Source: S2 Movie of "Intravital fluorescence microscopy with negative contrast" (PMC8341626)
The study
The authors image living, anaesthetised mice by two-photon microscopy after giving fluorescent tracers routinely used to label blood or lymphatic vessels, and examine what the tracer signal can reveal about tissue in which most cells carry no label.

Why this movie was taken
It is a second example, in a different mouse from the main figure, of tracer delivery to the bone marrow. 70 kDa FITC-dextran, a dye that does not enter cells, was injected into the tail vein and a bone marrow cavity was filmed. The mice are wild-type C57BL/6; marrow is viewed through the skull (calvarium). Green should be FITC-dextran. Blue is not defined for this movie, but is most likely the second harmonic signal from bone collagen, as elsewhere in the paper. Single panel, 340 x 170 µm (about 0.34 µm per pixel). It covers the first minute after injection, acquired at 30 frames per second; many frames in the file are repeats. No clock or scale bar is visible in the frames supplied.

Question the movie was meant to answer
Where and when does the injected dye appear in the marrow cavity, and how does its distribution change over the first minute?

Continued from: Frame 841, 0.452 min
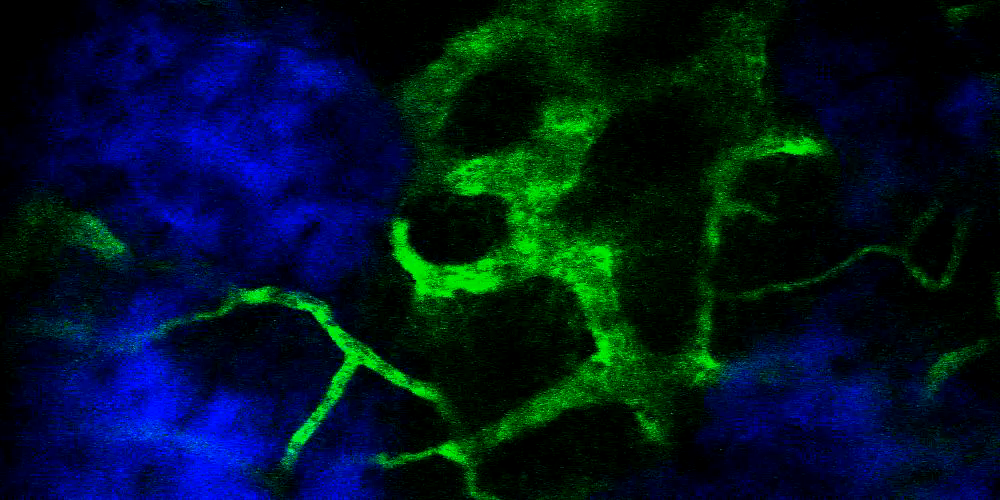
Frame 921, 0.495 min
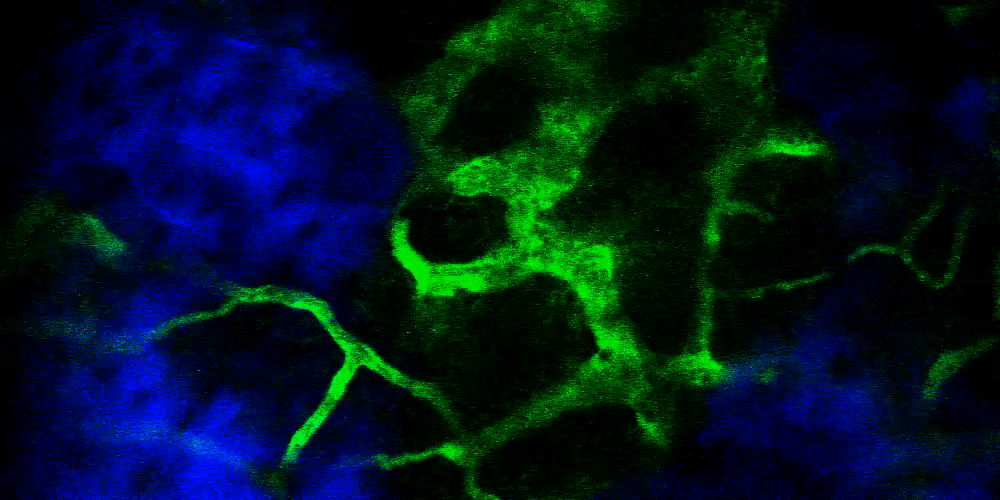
Blood now fills the late strand across the deeper cavity, joining the ring's extension to the broad channel near the hooked vessel; its signal doubles again between 27 and 30 s.

At the inner corner of the junction, a rounded dark cell about 5 µm across sits against the wall from roughly 28.5 to 29.8 s while plasma streams past it. It is probably a leukocyte held by the sinusoidal wall, since red cells in this stream cross such a distance in a fraction of a second.

At the feeder's fork, the start of the continuing branch fills with bright plasma at 28.8 s while a dark patch lies in the side branch; by 29.7 s the side branch is bright and the continuing branch dim. In the thin capillary a gap about 6-7 µm long opens again. Such gaps come several times a second and mostly close within 0.1-0.4 s, so separate cells passing in single file fit better than one lodged cell.

The marrow between vessels has brightened steadily to about 8-15% of the lumen's signal, and dark rounded cells begin to stand out in it. Dextran is therefore probably leaking into the interstitium. In other work, extravascular uptake of even 150 kDa dextran began as soon as it perfused skull marrow (PMC7736317).

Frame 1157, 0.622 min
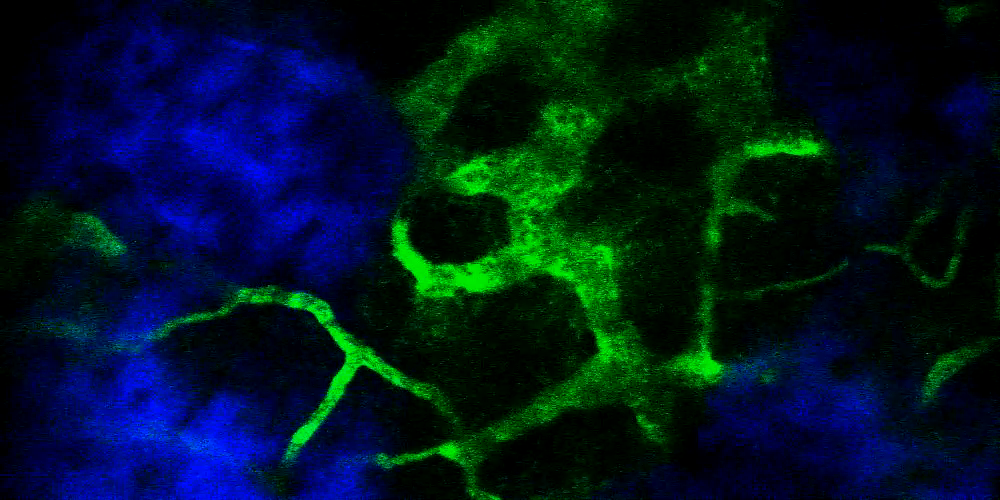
The cell held at the junction's inner corner is now creeping downstream along the far limb's inner wall, about 10 µm in 3 s (3-4 µm/s). Red cells on the ring's lower side stream at about 50 µm/s, so this fits a leukocyte rolling or crawling on the sinusoidal endothelium.

From about 31 to 36 s, several dark patches of roughly 4-5 µm, probably red cells excluding dextran, shift within the ring's lower side; by 37.3 s most have gone and bright plasma fills it again. The neighbouring bone-edge stretch stays nearly uniformly bright, although near-maximal signal there could hide small cells.

The inlet segment again receives a brief bright plasma slug, at 31.0 s, which has gone by 32.2 s, so delivery remains uneven. At 37.3 s dark patches lie in the feeder's bend, and bright plasma surrounds a small dark centre in the ring's upper extension, probably another cell. The thin capillary's gap closes by 36 s and reopens nearer its loop, fitting successive cells.

The island's margin beside the arm and the marrow around the hook keep brightening while vessel signal is steady, so dextran is probably still accumulating between cells.

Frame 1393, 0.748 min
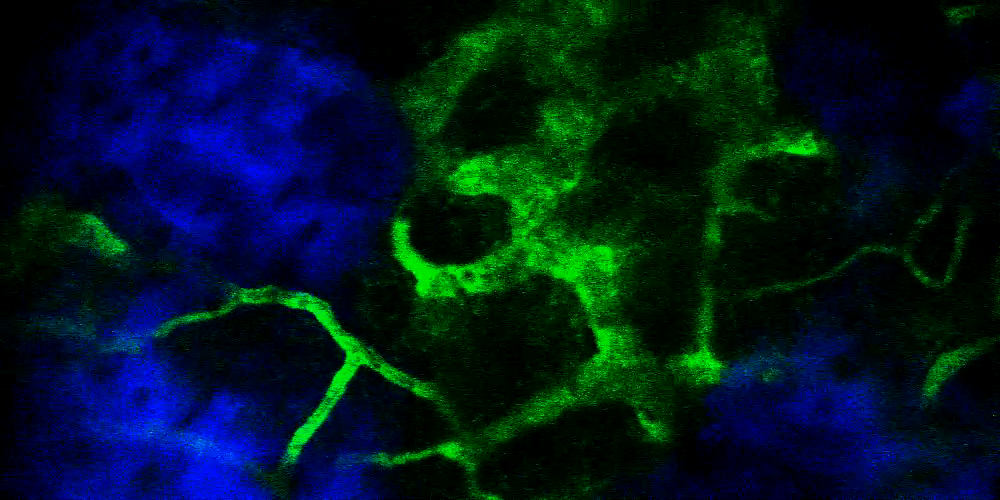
A slow-moving blood cell is travelling along the ring's lower side while red cells and plasma take turns filling it. The cell is followed from about 39 s to 45 s over roughly 25 µm, nearly stopping around 41-43 s, at an average of about 4 µm/s against about 50 µm/s for the stream. By 44.9 s it appears as a rounded patch, about 4-5 µm across, fully surrounded by dextran. Such slow, halting travel fits a leukocyte rolling on the wall. Around it, dark patches mottle the segment at 38.5 s, bright plasma fills it by 39.8-41.1 s, and dark patches return from 42.4 s. Near 43 s dark gaps also cross the bone-edge stretch, so cells do pass through it.

A small notch recurs at nearly the same place on this segment's outer wall, even at 41.1 s when plasma fills the rest. A wall-attached cell or a bulging endothelial cell could cause it, as could the wall's contour.

In the feeder's continuing branch, a darker core with bright margins at 44.9 s fits red cells travelling centrally beside a plasma layer. The thin capillary's gap closes, reopens at 42.4 s and closes again, while its junction pocket shrinks.

The marrow between vessels continues to brighten gradually, consistent with dextran leakage.

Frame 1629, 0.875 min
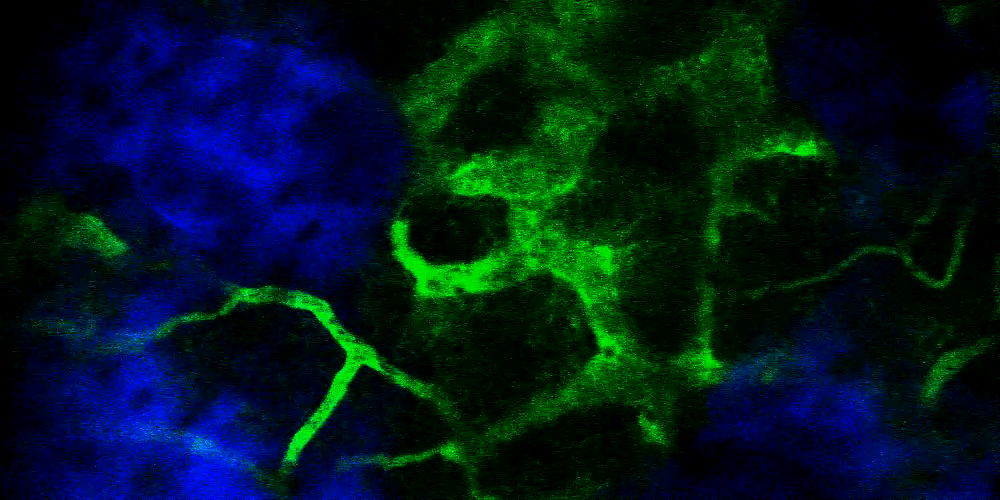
Blood cells and plasma keep exchanging in the filled network, with no new vessel. Cells mottle the ring's lower side at 47.5-48.7 s, then bright plasma fills it from the end near the far limb at about 50 s and nearly throughout by 51.2 s. Only small dark spots remain at 52.5 s, one near the earlier notch, so a wall-attached cell or an endothelial bulge there is still possible.

At the far limb's upper end, plasma-rich blood gathers at 46.1 s and again at 48.7-50.0 s, then thins to a band along the inner wall, again suggesting incomplete mixing. At the junction's inner corner, a rounded dark cell encircled by dextran stays against the wall from about 50.4 s to 52.5 s while the surrounding plasma changes. It is probably another leukocyte held there, as at 28.5-29.8 s.

The feeder's side branch is mottled at 48.7 s and bright by 52.5 s, when the continuing branch is mottled, so cells and plasma are still unevenly shared there. The capillary gap opens at 47.5 s and closes by 50 s.

Haze beneath the ring and signal in the island, around the hook and beside the far limb have all grown slowly, and thin bright lines begin to outline unlabelled cells. This fits dextran spreading through the interstitium.

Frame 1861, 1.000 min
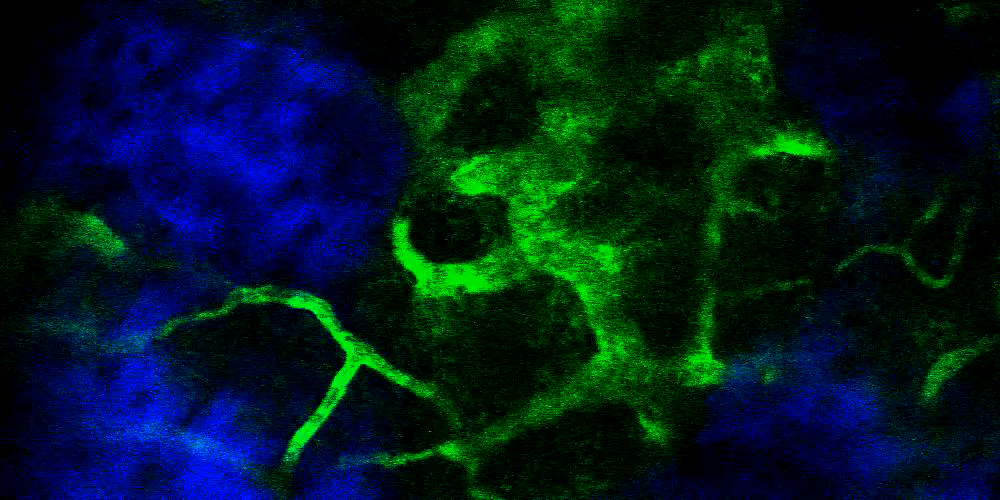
Blood cells and plasma keep taking turns inside the filled sinusoids, and the first minute ends with dextran also lying between marrow cells. The ring's lower side is mottled at 53.8-55 s, fills with plasma by 56.3 s, then darkens again at 58.7 s. A small notch in its outer wall stays put through each change, so a fixed feature (a wall-attached cell, endothelial bulge or wall contour) is now more likely than passing cells. Faint gaps cross the bone-edge stretch at 53-55 s. In the upper lobe, a dark centre ringed by dextran comes and goes, probably successive cells.

The encircled cell at the junction's corner moves off along the far limb at about 4 µm/s until about 55 s, again fitting a rolling leukocyte. The capillary gap opens, closes by 57.5 s and reopens at 60 s, about 9 µm long.

The island and other marrow between vessels have brightened steadily to about 15-20% of the sinusoid's signal, while bone and the lumen stayed nearly level. A honeycomb of rounded dark cells now stands out in this marrow, so dextran very probably leaks and fills the interstitium. Dextran thus reached narrow vessels within about 2 s and the last wide channels by about 30 s, and had probably begun to seep out from about 10 s.

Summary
Skull marrow receives blood through narrow vessels that open into wide, thin-walled sinusoids, where flow slows. Before dye arrived, only faint speckle lay between the bone surfaces. Dextran filled a probable arteriolar feeder, about 5 µm wide, by about 1.8 s. It then entered the sinusoidal network, with fronts moving at roughly 50 µm/s by 4 s. By 5.5 s the far limb was bright while the inlet had begun to dim, fitting a travelling bolus. A ring around a marrow island filled by about 7 s, broad, probably collecting channels between 7 and 21 s, and a last strand between them by about 30 s. Flow slows along this route: blood-cell mottling moves at about 50 µm/s on the ring's lower side, 20-25 µm/s down its arm and 10-15 µm/s in the outflow channels.

Dextran also leaves the vessels. From about 10 s, marrow between vessels brightens steadily while the sinusoid's own signal stays level, and by 60 s it reaches about 15-20% of that signal on the display scale. Rounded dark cells then stand out as a honeycomb, which haze from out-of-focus vessels would not produce.

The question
The movie answers this. Dye appears first in the feeder and proximal sinusoid (1-2 s), then the far limb (2-3 s), the bone-edge side of the ring and the thin capillary (about 4-5 s), the ring's arm and hooked vessel (6-9 s), the vessel along the bone (7-11 s), and the broad deeper channels (7-30 s). These spread along vessel-like paths, and cells stream the same way, so flow explains this phase.

A second, slower phase overlaps it. Signal rises between vessels from about 9-12 s in the island, inside the hook and below the inlet, and from about 16 s in marrow further from bright vessels. Steady lumen signal, flat signal over bone and emerging cell outlines make leakage into the interstitium the best explanation. In other work, dextran uptake into skull marrow began as soon as it perfused the vessels (PMC7736317). One plane, with display values and some vessels near the display maximum, cannot give a permeability or name the leaking wall.

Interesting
1. Single rounded cells creep along sinusoid walls at about 4 µm/s, near 30-33 s and 50-55 s at the junction's inner corner and at 39-45 s in the ring, roughly ten times slower than the nearby stream. They are probably rolling leukocytes (moderate confidence; no marker identifies them). Labelling leukocytes and blocking selectins or VCAM-1 would test this.

2. The thin capillary shows gaps about 4 or more times a second along much of its length, most closing within 0.1-0.4 s. This fits red cells in single file better than a lodged cell or pericyte constriction (moderate to high confidence). Its loop filled before its junction, so it is probably a second inlet. Faster line scans with labelled red cells would confirm direction and flux.

3. The feeder's two branches are sometimes bright and mottled in opposite ways, suggesting that red cells and plasma divide unevenly at the fork. Over the whole minute, however, their brightness is only weakly opposed, and the filling order does not settle which limb is the inlet (low confidence). Simultaneous tracking of labelled red cells and plasma would test this.

